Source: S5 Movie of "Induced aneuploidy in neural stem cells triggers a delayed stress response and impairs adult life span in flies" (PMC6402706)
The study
The authors built a genetic system in which one heat shock (37°C, 45 min) makes TEV protease, which cuts a modified RAD21 subunit of cohesin. The same heat shock, through Gal4, then makes TEV-resistant RAD21. Cohesin is thus lost only briefly, so that dividing cells missegregate chromosomes and become aneuploid. The authors apply this at chosen larval ages and study the tissues and the animals.

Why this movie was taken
It is part of the description of adults that had been heat-shocked as larvae, here about 48 hours after egg laying (AEL), the earliest age tested. It is an ordinary video of a whole adult, with no fluorescent marker shown. A title card reads "48hs AEL heat-shock eclosed flies"; the view is a single panel, and the last frame is darkened. The caption does not restate the genotype; the text implies the reversible system. No control is visible in the frames checked. No clock or scale bar is visible in them, and the frame interval is not stated.

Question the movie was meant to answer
What do adults heat-shocked at this larval age look like, and how do they behave?

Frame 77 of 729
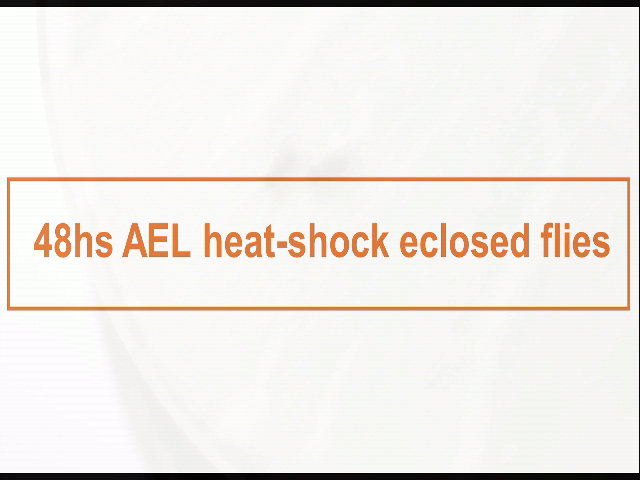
The animal is an adult fruit fly built largely from cells that divided when it was a larva. Imaginal discs supply its head, legs, wings and much of its cuticle, and neural stem cells supply most neurons of the adult brain and nerve cord, while many larval tissues grow by endoreplication, without mitosis. In dividing cells, cohesin rings hold sister chromatids together until anaphase, so that each daughter receives one copy. Cutting RAD21 opens the rings, sisters part early and chromosomes segregate unevenly; resistant RAD21 then restores cohesion, but daughters that are already aneuploid keep their wrong chromosome numbers.

At about 48 hours, near the first larval molt, many of these divisions still lie ahead. In other work, disc epithelia often kill aneuploid cells and regrow from healthy neighbours, whereas a lost or faulty neural stem cell is harder to replace. The adult's form therefore tests disc repair, and its posture and walking test the nervous system and muscles together.

The title says the flies eclosed, so they survived metamorphosis despite the early insult. Behind the fading card, a small dark shape is probably the fly, but neither its anatomy nor its movement can be judged yet.

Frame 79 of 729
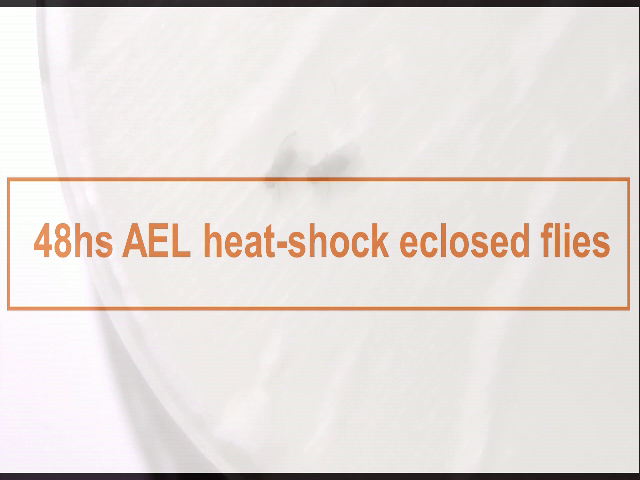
The animal shows no detectable change: the dark shape stays in the same place while the title card fades, and two frames are too few to tell rest from impaired movement. The shape now resolves into two dark patches with a paler gap between them. These are most simply two flies standing close together, as the title's plural suggests, but two parts of one body or a body and its shadow are not excluded, so I would not read the gap as a malformation.

Any aneuploidy was generated days earlier, in larval divisions. What the adult can now show is its lasting result: neurons, muscles and cuticle that are largely past dividing and are no longer being replaced by the growth that can mask losses in larval discs. Whether that leaves the legs and wings well formed and the nervous system able to coordinate them has to be judged once the animals are clear of the title.

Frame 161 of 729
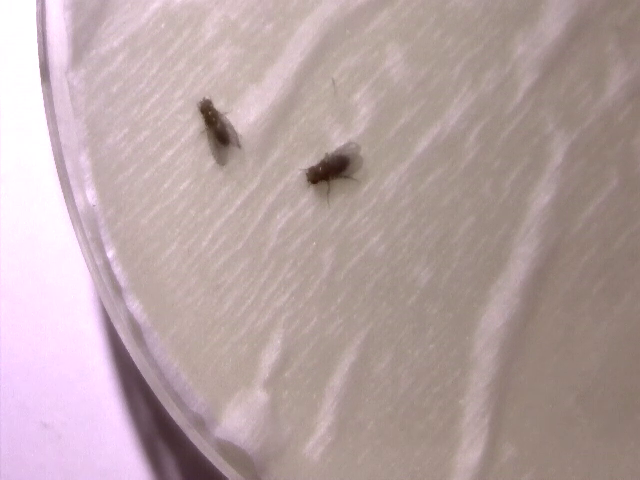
The two dark patches are two flies, and one of them walks: it starts beside its companion facing obliquely away, pauses briefly, then moves off by roughly one and a half body lengths while swinging steadily to its right through more than a right angle. Turning on foot normally requires the left and right legs to step unequally, driven by brain signals onto leg circuits in the nerve cord, so this animal retains at least basic coordination and working leg muscles.

The other fly stays in place, upright, with two legs of its left side stretched out sideways. It may be resting, or may struggle to start walking; neither can be settled without a control.

Both flies have a head, thorax and abdomen of roughly normal form, consistent with discs having compensated for early cell loss. The wings are less even: the companion's and the walker's left wing are broad and rounded, whereas the walker's right wing looks narrow and pointed with a darker tip, at every heading through the turn. It is held apart from the left one and could be curled, poorly spread after eclosion, damaged, or only tilted on edge, so a local disc defect is one possibility among several.

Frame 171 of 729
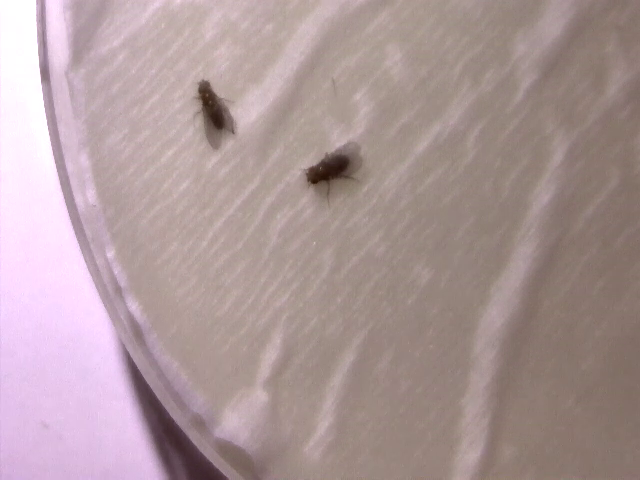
The walking fly has almost stopped turning and creeps nearly straight ahead, advancing about a third of a body length after a brief near-standstill. Straight walking needs roughly balanced stepping on the two sides, so the nerve-cord circuits that drove the earlier turn can also produce fairly even output. Its legs reach out on both sides of the thorax, but the individual steps are not resolved well enough to judge its gait. The slow pace could be ordinary exploration or a mild motor deficit.

Its wings stay parted in a narrow V both before and after this advance, and the right one still looks narrow and pointed beside the rounded left, which makes a single passing flick less likely. Small muscles at the wing hinge normally fold the wings back, so weak control, an altered hinge or a misshapen blade is possible, but so is an injury or normal variation.

The companion keeps its place and its splayed legs while remaining upright. Such steadiness fits quiet standing as well as reluctance to walk, and gives no evidence that aneuploid neurons are responsible.

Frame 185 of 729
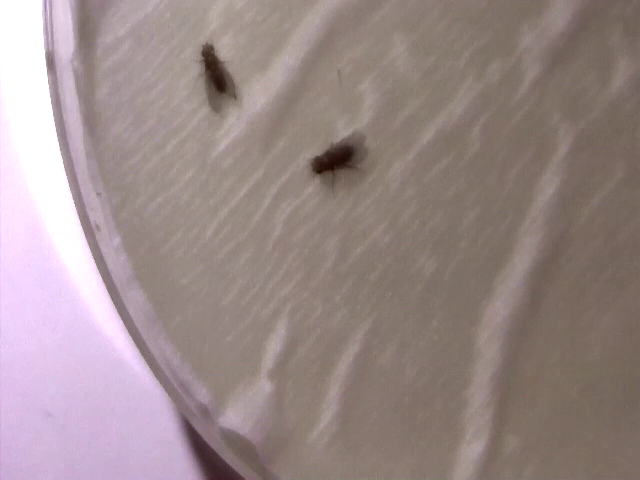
The walking fly keeps creeping forward on nearly the same heading, but in uneven bouts: it advances, slows, then gains again at the end. Measured against its companion and the surface, it covers about half a body length. Its nervous system can therefore restart forward stepping after slowing and hold a course. In other work on flies, brain neurons descending to the nerve cord start and stop walking, and healthy flies also walk in bouts. The halting progress is therefore not by itself a sign of damaged circuits, though weak drive to the legs remains possible.

The companion has still not taken a step, and its legs stay extended to the side. Staying upright probably needs steady motor output to the leg muscles, so some postural control is spared; whether it can start walking remains untested. The walker's wings also stay parted, with the same narrow right blade, making a lasting wing shape or posture more likely than a brief flick, without showing its cause.

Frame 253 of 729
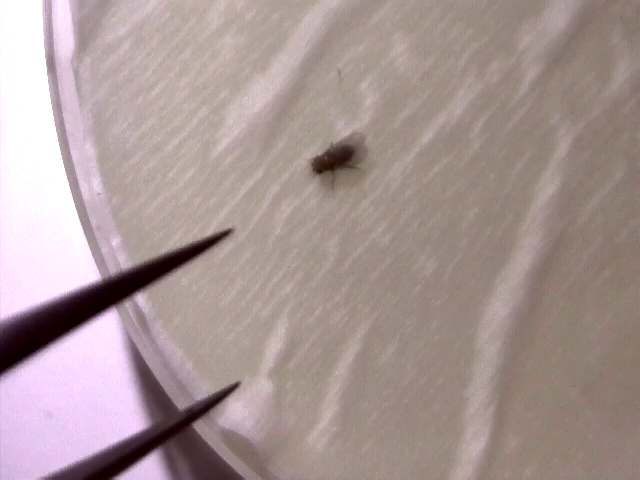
The walking fly sustains forward locomotion long enough to leave the view. It bends its course only slightly and covers about two body lengths, faster in the middle than in the last part still visible. Its leg circuits can therefore keep up rhythmic, roughly balanced stepping beyond short creeps, which weakens the case for a severe lack of drive to the legs. Its wing tips are still apart as it exits, the left rounded and the right pointed and darker at the tip. A fold or curl that persists through walking and changes of heading fits a misshapen or damaged wing better than a passing movement, though a steady tilt remains possible.

The companion has not moved its body, and its splayed legs hold their stance. Standing so long while its sibling walks away makes a locomotor deficit more plausible, but a healthy fly can also rest.

Forceps have now come within about two body lengths of the companion, probably to prod it. A nearby object can trigger visual escape in flies; this one shows no response yet, but the tips have only just arrived. Touch would better test whether sensory input can recruit its leg motor circuits.

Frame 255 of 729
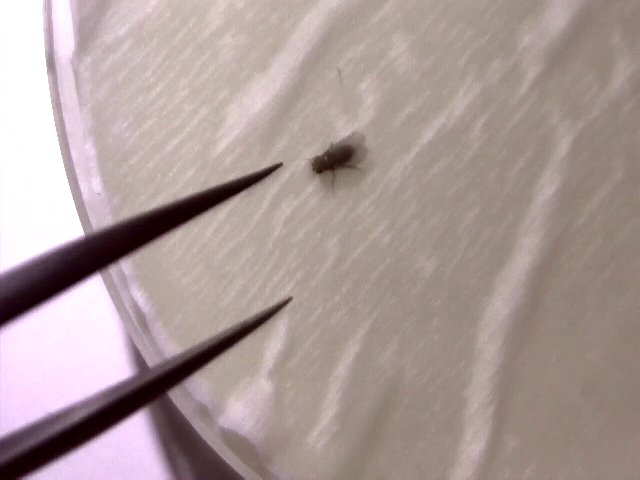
The stationary fly does not react as the forceps advance by more than a body length, bringing one tip, seen from above, to about half a body length in front of its head. Its body, parted wings and splayed legs hold the same pose, with no step, turn, crouch or wing raise. The tip's shadow still falls far from it, so the forceps are well above the surface and the true distance is larger.

In other work, looming-sensitive neurons of the optic lobe excite descending neurons, including the giant fibers, which drive the jump and flight muscles. Much of the optic lobe is generated by divisions after the heat-shock age, so inherited aneuploidy could plausibly weaken this pathway at its visual, descending or motor stages.

The stillness is only a weak hint of that. The interval is just two frames of unknown duration, the tip has not touched the fly, and healthy flies that are slow or still when a threat looms tend to freeze rather than flee (PMC6135764). Contact would bypass vision and test touch-evoked leg movement.

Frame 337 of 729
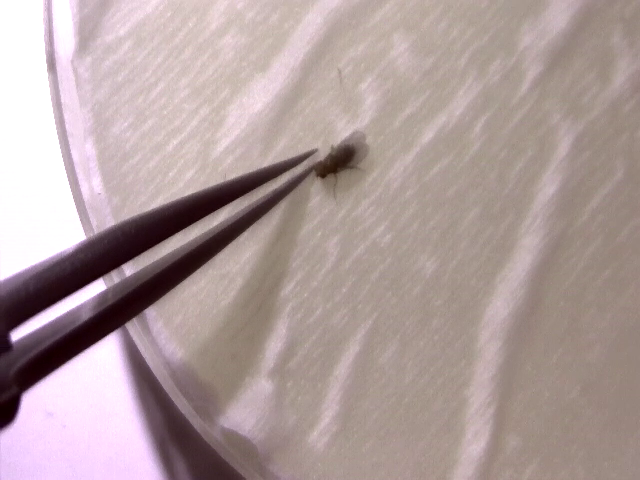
The fly does not escape as the forceps close, hover and then descend on it, and it gives way only slightly when the tips reach its head. Until the last part of the interval its body, wings and legs hold their pose. Then the head and front of the thorax shift aside by roughly a tenth of a body length and one outstretched leg moves with them, while the abdomen and wings barely move. The tips probably pushed the front end, though a weak recoil is possible. Their shadow converges on them only late, so the close approach comes at the end.

A longer, closer visual threat without flight is compatible with reduced responsiveness, but a fly that is already standing still is also the one most likely to freeze. Head bristles normally carry touch to the brain, and descending neurons then recruit leg circuits in the nerve cord. Aneuploidy could weaken any of these stages or the muscles, but contact has only just begun.

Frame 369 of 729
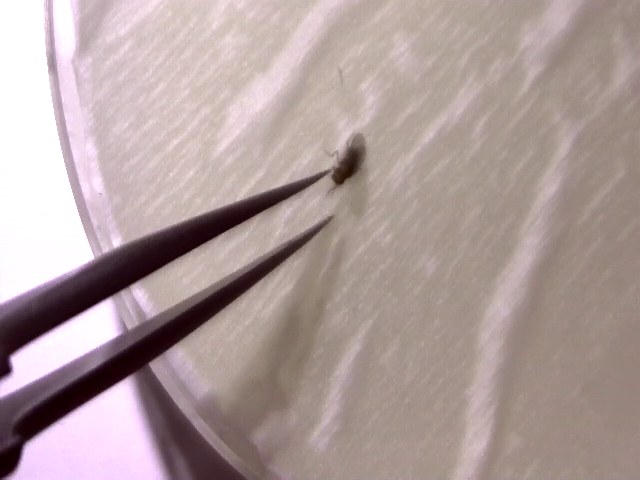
The fly is tipped up off the surface by the forceps, and its legs stay in contact with them instead of kicking free. At first the tips shift only its head and thorax a little. Then, as they press beneath the head and spread apart, the front end is pushed back by about a third of a body length while the wing tips stay nearly in place. The fly's own shadow slides well away from its head while still meeting it near the wing tips, so the front of the body is probably raised and the rear is the pivot. The body looks shorter, then narrower with its wings seen more edge-on, so it probably also rolls. Some splayed legs lose the floor: forelegs reach to the tips, and a bent middle leg hangs out to one side.

The tips are apart, so the legs are not clamped between them; the fly may be gripping the metal with its claws and pads, or be propped up passively. In flies, loss of ground contact and changing leg load are sensed by leg proprioceptors, and nerve-cord reflexes then make the legs search for a hold. Being lifted by a tool says little about weakness, since any fly would yield. What remains striking is that it neither jumps nor flies.

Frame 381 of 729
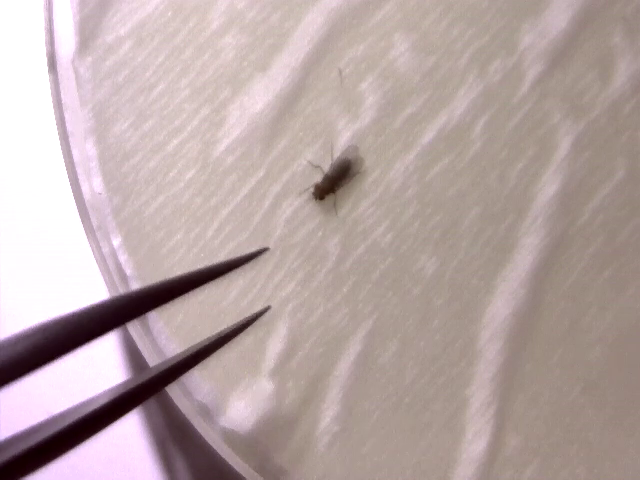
The fly comes back down onto its feet as the forceps withdraw, so its legs and nerve cord can restore posture. Early in the retreat its front end is still raised and its forelegs reach toward the leaving tip. Then, almost at once, the body drops: its shadow tucks back beneath it, and the head has swung by roughly half a body length toward the retreating tips, ending turned from its original heading rather than where it began. The forelegs were probably still holding the metal and were drawn along until they let go.

Afterwards the wings look broad from above again and the legs spread outward on both sides, one after another, while the trunk becomes almost still. Flies normally sense regained contact and load through leg sensory neurons, and nerve-cord circuits then place the feet. The drop itself needs only gravity, but the orderly return of the legs to a splayed stance argues against paralysis.

It still does not walk away. Postural reflexes thus seem better preserved than escape or walking initiation, a difference aneuploid brain circuits could cause but freezing could mimic.

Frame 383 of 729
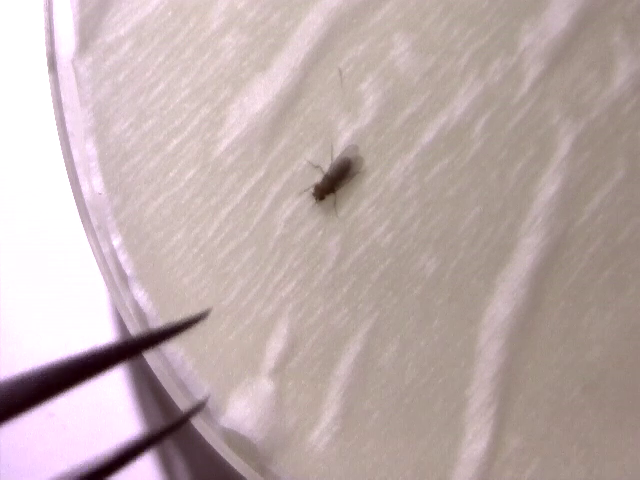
The fly holds its regained stance without help: its trunk, wings and outstretched legs keep the same pose while the forceps withdraw from about one and a half body lengths from its head to about three. With nothing near enough to cling to, its own legs must now be supporting it. Tonic drive from nerve-cord motor neurons to the leg muscles, together with grip by claws and pads, probably maintains this posture, although a splayed stance demands little effort.

The fly neither walks away nor grooms or turns after being handled. In other work, strong touch often leaves flies aroused and walking for a while, so this quiet weakly favours poor walking initiation, possibly from aneuploid neurons in the brain or nerve cord. But the interval is only two frames, and freezing after a disturbance would look the same. A longer undisturbed period would better show whether the fly can walk spontaneously.

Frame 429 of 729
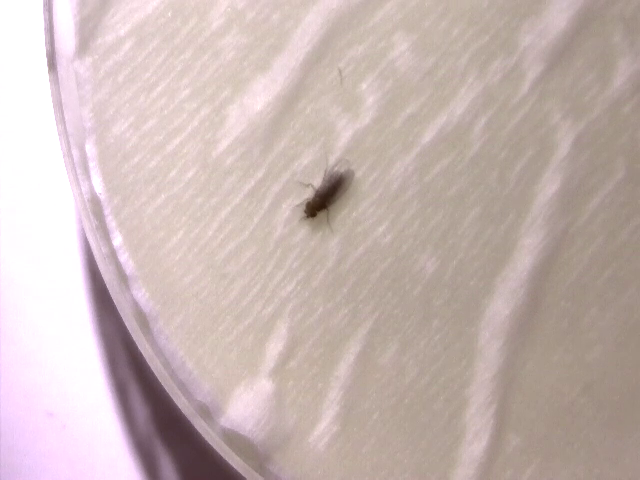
The fly now walks without being touched: it creeps forward by roughly a third of a body length after the forceps have gone, by taking a few real steps. Its left middle foot stays on one spot while the trunk moves past it, then is replanted about a quarter of a body length ahead within a few frames and holds again. Later the right middle leg, which has trailed further and further back, is swung forward in the same abrupt way. The heading hardly changes, and the path runs a little oblique to the body axis, as can happen when the legs of the two sides push unequally.

Feet that hold and then jump ahead show active stepping: leg muscles pull the body over gripping feet, and nerve-cord circuits lift one leg while others support it. The surface itself does not move.

This weakens my suggestion of poor walking initiation, since walking circuits can be recruited, either spontaneously or as delayed arousal from the handling. The long wait between steps points to low drive more than to legs that cannot move. Aneuploid neurons could cause that, but so could cautious recovery after handling.

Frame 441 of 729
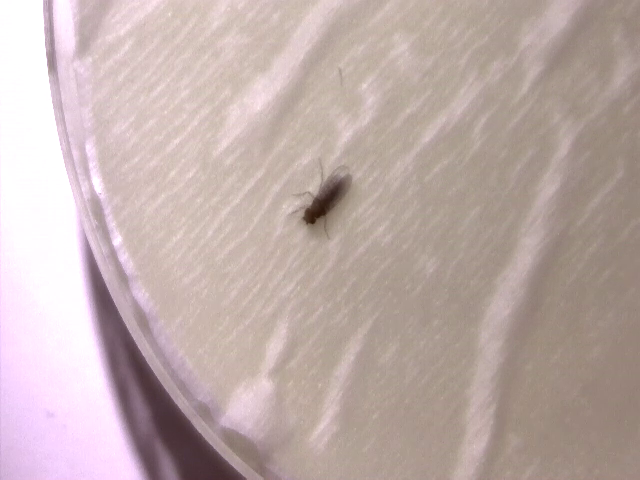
The fly barely advances: after its earlier creep, it shifts by only about a tenth of a body length, keeping nearly the same heading. Its legs stay splayed on both sides and its wings stay slightly parted, so leg muscles still hold a stance while any drive to walk is weak or intermittent. The feet are displaced by about as much as the trunk, and the side legs end a little more extended, which suggests small replacements of the feet, though no full stepping cycle can be seen.

The shift again runs somewhat oblique to the body axis. The surface stays put, so this small drift is best read as more of the same hesitant stepping, with uneven push from the two sides.

Touch has thus left no visible lasting arousal. A low walking drive from aneuploid brain or nerve-cord neurons would fit, and so would a healthy fly pausing.

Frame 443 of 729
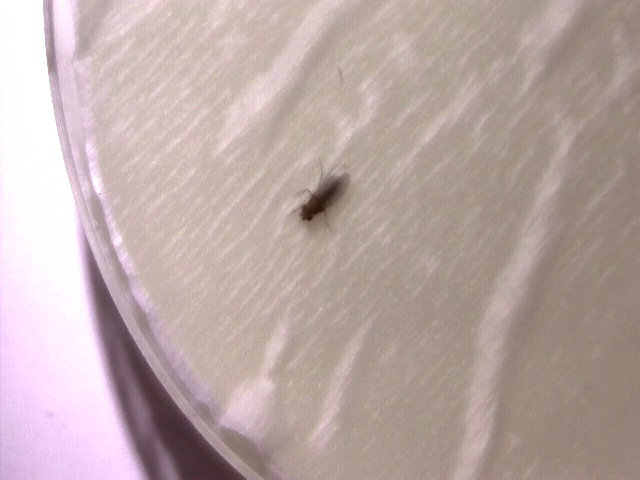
The fly makes a very small shift of posture with its legs. Its head and thorax move by about a twentieth of a body length toward its right side, while the middle and hind feet on that side stay almost where they were and the middle leg looks more sharply bent. On the left, one foot is displaced more than the trunk, so that leg was probably drawn in or lifted.

The body therefore moves over feet that hold, although leg tips are close to the limit of what is resolved. Flexor muscles of the anchored legs, driven by nerve-cord motor neurons, probably pulled the body over, with tarsal claws and pads providing the grip. Shifting weight to one side before freeing a leg on the other is a normal way to keep balance.

Individual legs can therefore be moved independently, but no coordinated walking bout follows. Low or intermittent walking drive remains possible, as does ordinary settling.

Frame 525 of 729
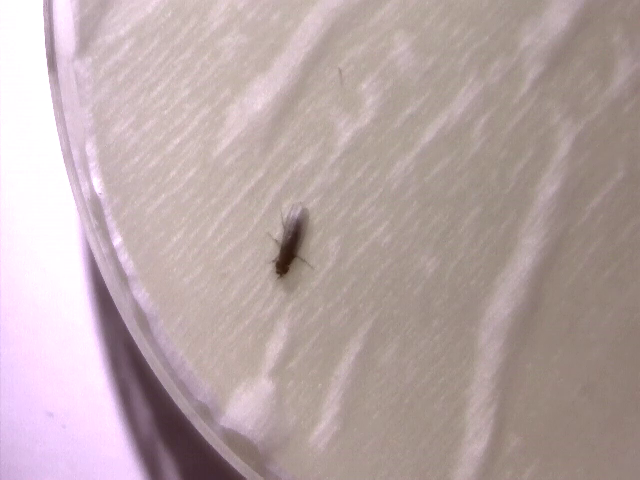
The fly now sustains a walking bout without being touched, so its brain and nerve cord can drive the legs for longer than the brief creeps and pauses I stressed earlier. It advances by about a body length at a fairly even pace, slowing only near the end. It also swings its heading to its right by about 25 degrees, half of that in one short stretch, then walks straighter. Unequal output to left and right legs probably steered the turn, before more balanced stepping took over.

The left middle leg shows where the slowness comes from. Its foot stays planted for about 36 frames while the trunk travels half a body length past it, then is swung about a third of a body length forward within two frames. In healthy flies too, swing time stays nearly constant while stance lengthens as walking slows (PMC3545443). The fly therefore steps rarely rather than feebly, which fits low drive to working leg circuits.

At ordinary video rates this would be roughly a millimetre per second, against 7 to 45 in uninterrupted walks of healthy flies in that study. Aneuploid neurons could lower the step rate, but cautious exploration could too. The wing tips remain slightly parted.

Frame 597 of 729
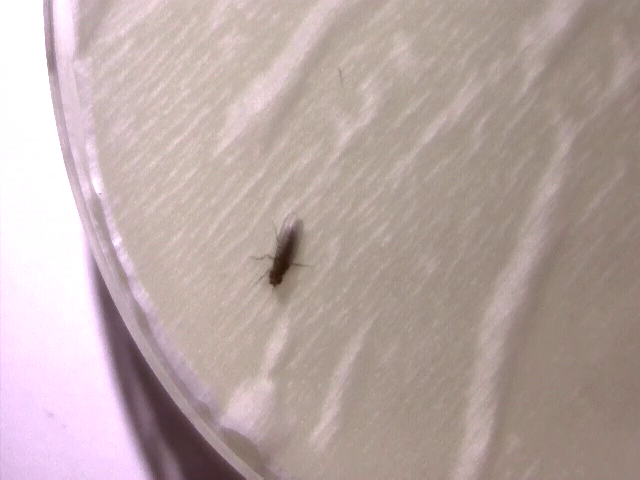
The walking bout has ended. The fly stands almost still for well over half of the interval, then creeps forward by only about a fifth of a body length on an unchanged heading, so its drive to walk comes and goes.

The legs show how this small advance is made. On the left, the middle foot stays nearly in place while the thorax passes over it, so that leg changes from pointing forward to pointing straight out. This is what a stance leg does when its muscles push the body along a planted foot. On the right, the foreleg and then the middle leg end up extended outward, so they were probably lifted and replanted in turn.

Nerve-cord circuits can thus still coordinate support on one side with reaching on the other. Too few steps are visible to judge gait. Slow, intermittent output from aneuploid neurons would fit, but healthy flies also walk in bouts, and without a control the two cannot be separated.

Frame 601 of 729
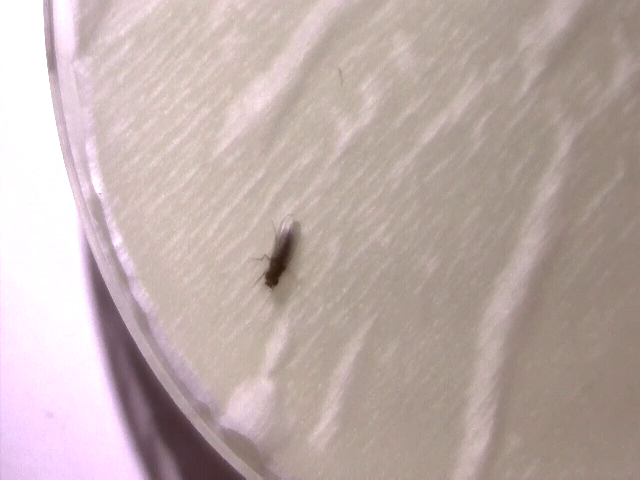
The fly lifts one leg while shifting its weight onto the legs of the other side. It first holds still. Then, within about one frame, the left middle leg, the stance leg it had just pushed over until it pointed straight out, disappears from view, and the trunk moves by nearly a tenth of a body length, forward and toward the right, without clearly turning. On the right the foreleg and middle-leg feet stay nearly in place while the middle leg bends more sharply, as expected if its flexors draw the body over a gripping foot.

This repeats the earlier sideways settling, with active control of single legs. The missing leg is probably tucked under the body or still in swing. It has not visibly been replanted, so this could be the start of a step or only a posture change.

The leg movement itself is abrupt, so the fly's slow progress probably owes more to infrequent stepping than to weak leg muscles, in line with the long stance seen in its walking bout.

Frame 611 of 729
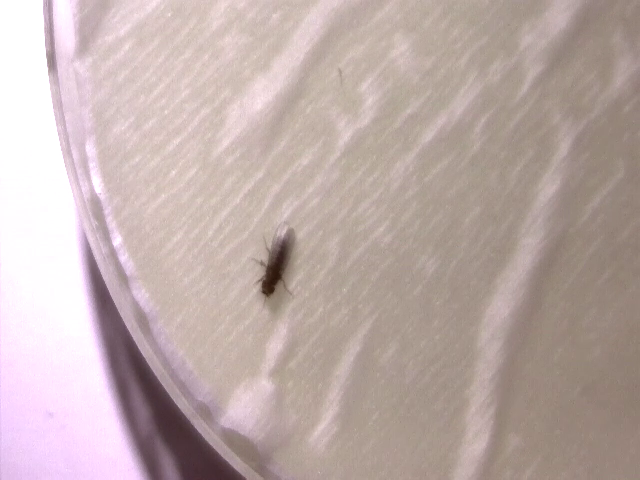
The leg that had vanished is replanted, so the movement I left open was the start of a real step. The left middle leg reappears obliquely forward of where it had stood, by more than half a body length, within about two frames. The trunk begins to advance as that foot lands and gains most of its ground immediately afterwards, about a sixth of a body length in all along its heading, before the fly stands almost still again.

The feet show the division of labour: on the right the middle foot roughly holds its place as the thorax moves past it, and a foreleg reaches ahead, while the replanted left foot also stays put. Support on one side during swing on the other suggests that the nerve cord still orders leg phases properly, probably with leg sensory neurons reporting load once the foot lands.

This supports infrequent stepping over weak muscles as the cause of slow progress. Sparse walking drive from aneuploid neurons could explain it, but so could a healthy fly's cautious pausing.

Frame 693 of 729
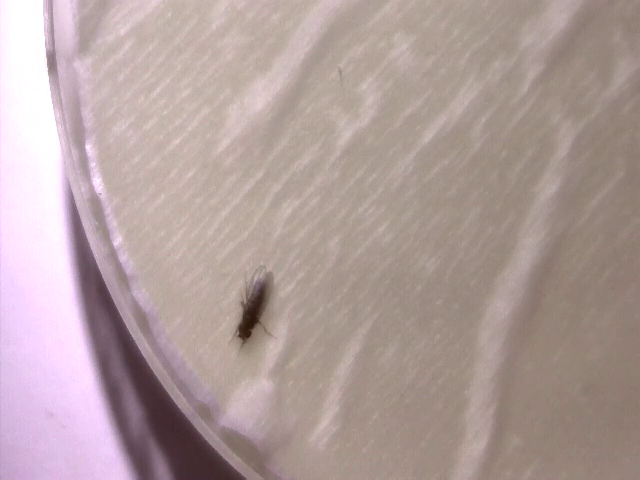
The fly starts another unprompted walking bout, stops, then turns as it sets off again, so its walking drive keeps returning without touch. It advances about two-thirds of a body length at a fairly even pace, swinging slightly to its left, then slows almost to a standstill. Finally its head and thorax swing back toward the dish wall by roughly 10 degrees while the wing tips move less, and both forelegs end up reaching ahead of the head. Uneven stepping on the two sides, set by descending signals to the leg circuits, probably steers this turn.

The left middle leg again steps rarely but well: its foot holds for at least 25 frames while the trunk passes it, the leg disappears for a moment, and the foot lands about 0.4 body length ahead, where it stays through the pause. Short steps are therefore not the reason for the slow progress, nor are pauses alone; within a bout the legs simply cycle slowly. Aneuploid neurons could cause that by weakening walking drive, as could cautious exploration. The wing tips are still slightly apart at the end. Starting, stopping and steering thus all remain possible, and speed is the clearest candidate deficit.

